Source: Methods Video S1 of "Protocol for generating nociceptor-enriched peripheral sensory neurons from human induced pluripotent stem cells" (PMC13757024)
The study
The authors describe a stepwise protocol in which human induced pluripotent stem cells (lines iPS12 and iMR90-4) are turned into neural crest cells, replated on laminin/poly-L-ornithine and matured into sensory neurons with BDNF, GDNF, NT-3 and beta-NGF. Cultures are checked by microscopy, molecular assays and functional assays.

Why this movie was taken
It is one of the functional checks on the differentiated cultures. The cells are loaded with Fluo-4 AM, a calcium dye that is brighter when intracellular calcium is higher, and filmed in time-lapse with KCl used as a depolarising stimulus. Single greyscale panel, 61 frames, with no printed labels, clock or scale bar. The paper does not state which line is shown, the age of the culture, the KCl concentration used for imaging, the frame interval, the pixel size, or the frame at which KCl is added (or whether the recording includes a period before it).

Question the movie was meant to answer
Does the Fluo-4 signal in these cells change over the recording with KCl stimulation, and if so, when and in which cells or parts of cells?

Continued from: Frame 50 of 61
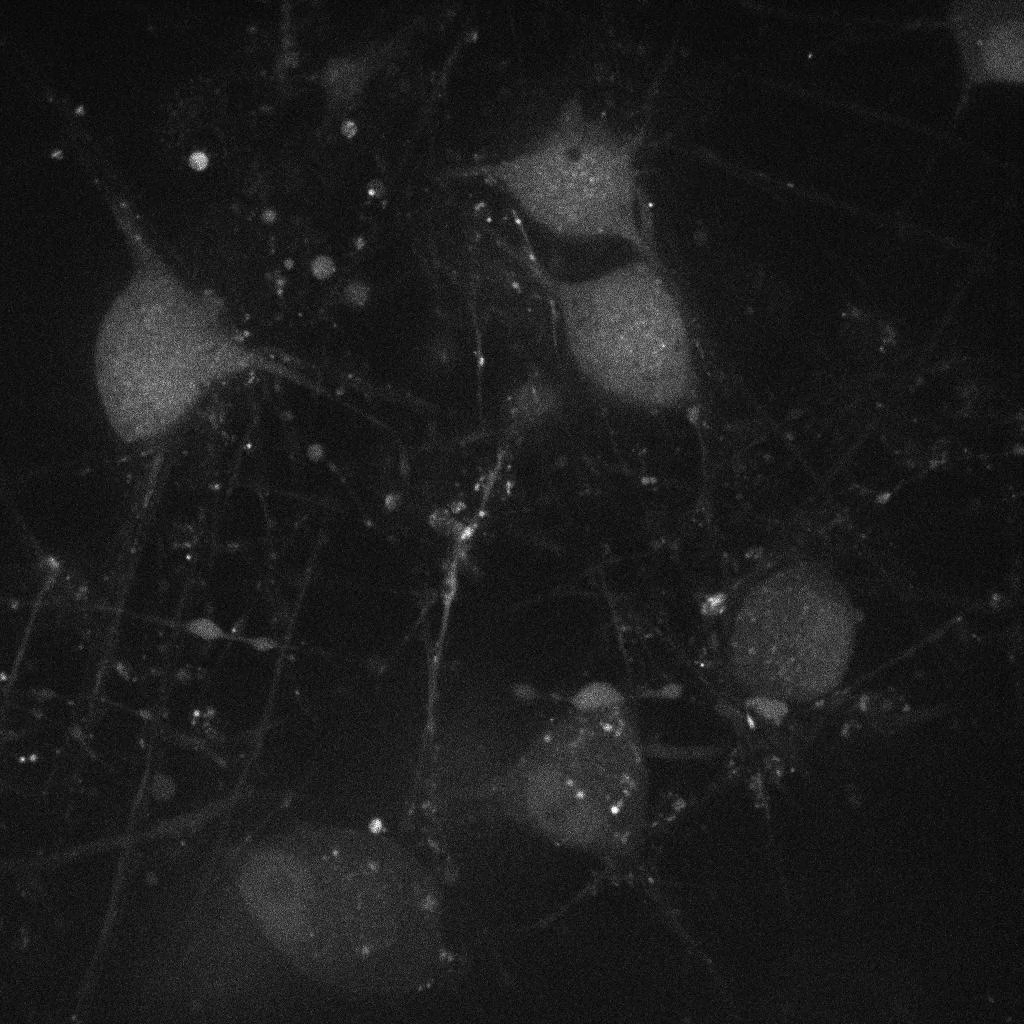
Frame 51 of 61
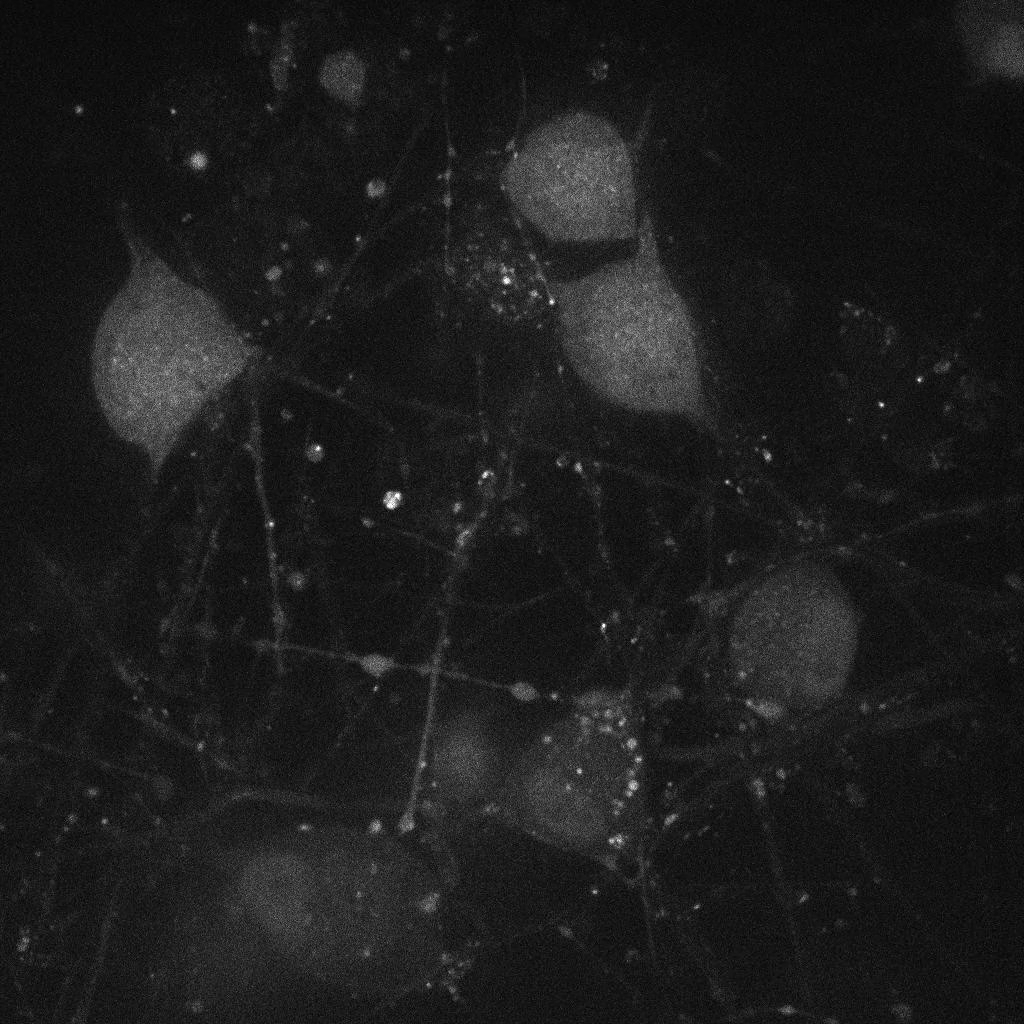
The neurons are abruptly sampled at a different depth, close to that of roughly the first 15 frames, and no calcium response accompanies the step. Their outlines return to the earlier form: the upper paired neuron is rounder and loses its dark inclusion, its partner shows tapering poles, and the punctate cell beside them and the blurred soma beside the granular cell are back. Neurites cannot grow, nor cells arrive, in one frame, so an abrupt focal change, perhaps deliberate refocusing, best explains this. KCl addition could have disturbed the dish, but that remains a guess.

The somata do not brighten together: the upper paired neuron gains about 5% as a fuller section of it is cut, the left-hand one gains under 2%, the lower paired one barely changes and the right-hand one dims slightly. Against earlier frames of similar depth, the left-hand and paired neurons are about 6% dimmer, which argues against a hidden rise of any size, though a very small one could be masked.

The middle stretch of the beaded axon returns, with two distinct varicosities on a continuous shaft, while the left-hand pair fades. These are probably one intact axon climbing through the layers, so much of their earlier brightening and fading probably reports depth rather than local calcium signalling.

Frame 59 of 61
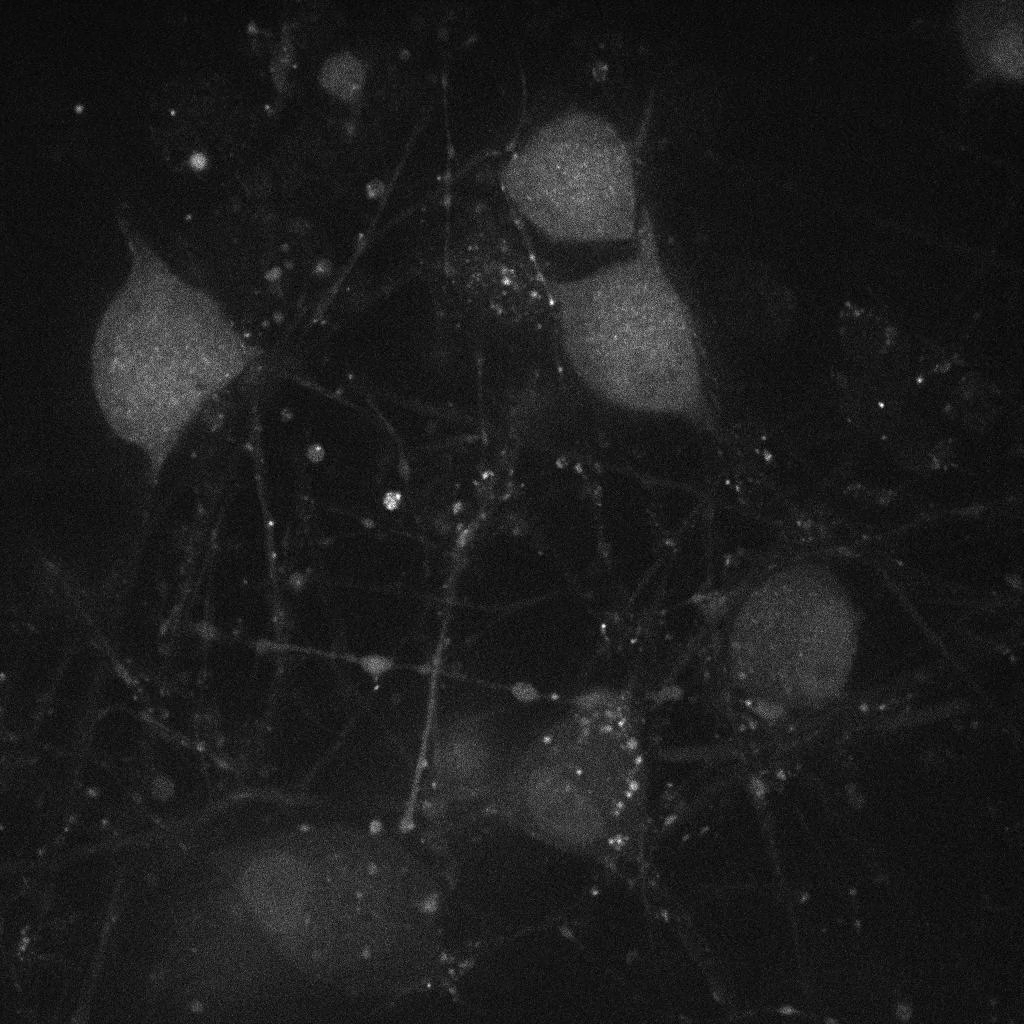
The neurons still show no depolarisation response in the frames after the focal jump. With the focal plane now changing only slowly, their somata can be compared again: Fluo-4 in the left-hand, paired and right-hand neurons falls by another 1–3% through frame 59, continuing the decline seen before the jump, and bleaching or drift could account for it. If KCl addition caused the jump, it was not followed by a sustained calcium rise, which weakens that guess. A brief rise during the jump itself cannot be excluded, nor can slow delivery, since the frame interval is unknown.

A curved neurite leaving the left-hand neuron becomes traceable to a small swelling, and a thin branch sharpens below the right-hand neuron's upper edge, while the blurred soma beside the granular cell fades. The beaded axon's left-hand end brightens as the swelling beside the right-hand soma dims. These opposite changes in unconnected places fit continued slow drift in the same direction as before the jump. The swellings keep their shape and spacing, so the axon remains intact.

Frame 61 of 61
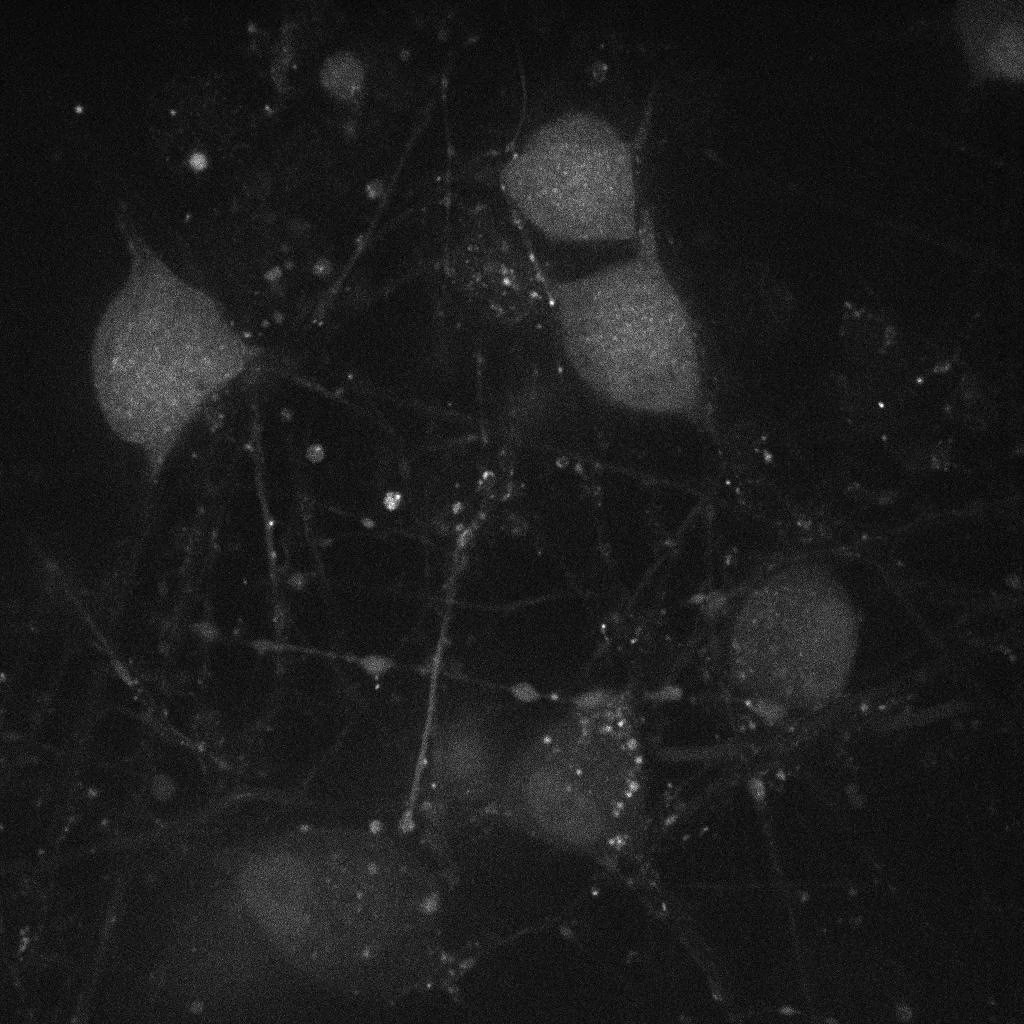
The neurons end the recording without a visible depolarisation response: Fluo-4 in the left-hand, paired and right-hand somata stays level or slightly lower through frame 61, with no shared rise. The curved neurite that had become traceable from the left-hand neuron fades again, while a process low on the left and fine puncta in the right-hand soma sharpen. Neurites do not retract that way in two frames, so focal drift continues. The beaded axon keeps its swellings and connecting shaft.

Across the movie, the large somata lose about 8–11% of their Fluo-4 signal gradually, and the only abrupt change was the depth jump between frames 50 and 51, which no sustained calcium rise followed. The cells could have few functional voltage-gated calcium channels, or KCl could have been late, too dilute, or already present, leaving channels inactivated and calcium cleared before filming. A brief rise could also fall between frames. Without a marked addition time or a positive control such as ionomycin, the movie neither demonstrates excitability nor rules it out.

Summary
Sensory neurons at rest keep cytosolic calcium low. Raised KCl should depolarise them, open voltage-gated calcium channels and brighten Fluo-4, first as calcium enters and often further as the ER releases more. In this culture the large somata instead lost Fluo-4 signal slowly, by about 8–10% from frame 1 to 49, with no rise shared between cells; bleaching, dye loss and focal drift could all contribute. Neurites and varicosities appeared and faded in opposite directions, best explained by slow focal drift through a layered network.

Between frames 50 and 51 the sampled depth jumped back to roughly that of the first 15 frames: the rounded upper paired neuron, the punctate cell beside the pair and the middle of the beaded axon returned. A thin central process seen around frames 3–8 also reappeared at frame 52 and faded again, as a depth change repeated would predict. Refocusing explains the jump at least as well as disturbance by added solution. Drift and slow dimming then resumed, and the beaded axon remained intact through frame 61.

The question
This movie answers the question partly. No soma shows a Fluo-4 rise that can be assigned to calcium. Before the jump, no shared somatic rise exceeds about 1% of the signal, and a 3% rise lasting two frames would have been detectable. Compared with earlier frames of matching depth, the left-hand and paired neurons are about 6–8% dimmer at frames 51 and 61. That argues against a sustained, culture-wide rise persisting to the end. Other iPSC-derived nociceptors give prominent transients to 25 mM KCl (PMC7348931), so a comparable response in these somata during the recorded frames should have shown.

The varicosity beside the right-hand soma brightened by about 70–75% up to frame 25 and was back near its starting level by frame 41. The outermost left-hand swelling more than doubled by frame 49 and lost that gain at the jump. Both coincide with focal drift and cannot be assigned to calcium. With KCl timing and dose unknown, the movie neither demonstrates nor excludes excitability, and a rise briefer than the frame interval, or hidden by the jump, could have been missed.

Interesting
1. The beaded axon keeps its spindle-shaped swellings in place throughout. They could be organelle-rich varicosities, like those of CGRP-containing sensory axons, which hold vesicles and mitochondria (PMC7327034), or stable stress beading. Persistence is clear; identity is uncertain. Staining for CGRP, mitochondria and tubulin, with z-stacks during KCl, would help.

2. The large lower cell, the granular cell and the right-hand neuron have nuclei brighter than their cytoplasm, unlike the left-hand and paired neurons. In the right-hand and granular cells the nuclear signal is about 20% lower late on than at matching early depths, against 6–8% in the large somata, while the large lower cell keeps its contrast. Falling nuclear calcium, bleaching or dye leaving the nucleus could each do this; the decline is fairly clear, its cause a guess. Peripherin or BRN3A and glial markers after imaging, plus a calcium-insensitive dye at fixed focus, would separate cell type from dye behaviour.

3. The granular cell carries bright puncta that persist to frame 61, probably dye held in lysosomes, perhaps after taking up debris. Confidence is moderate for vesicles and low for uptake. LysoTracker and labelled-debris feeding would test it.

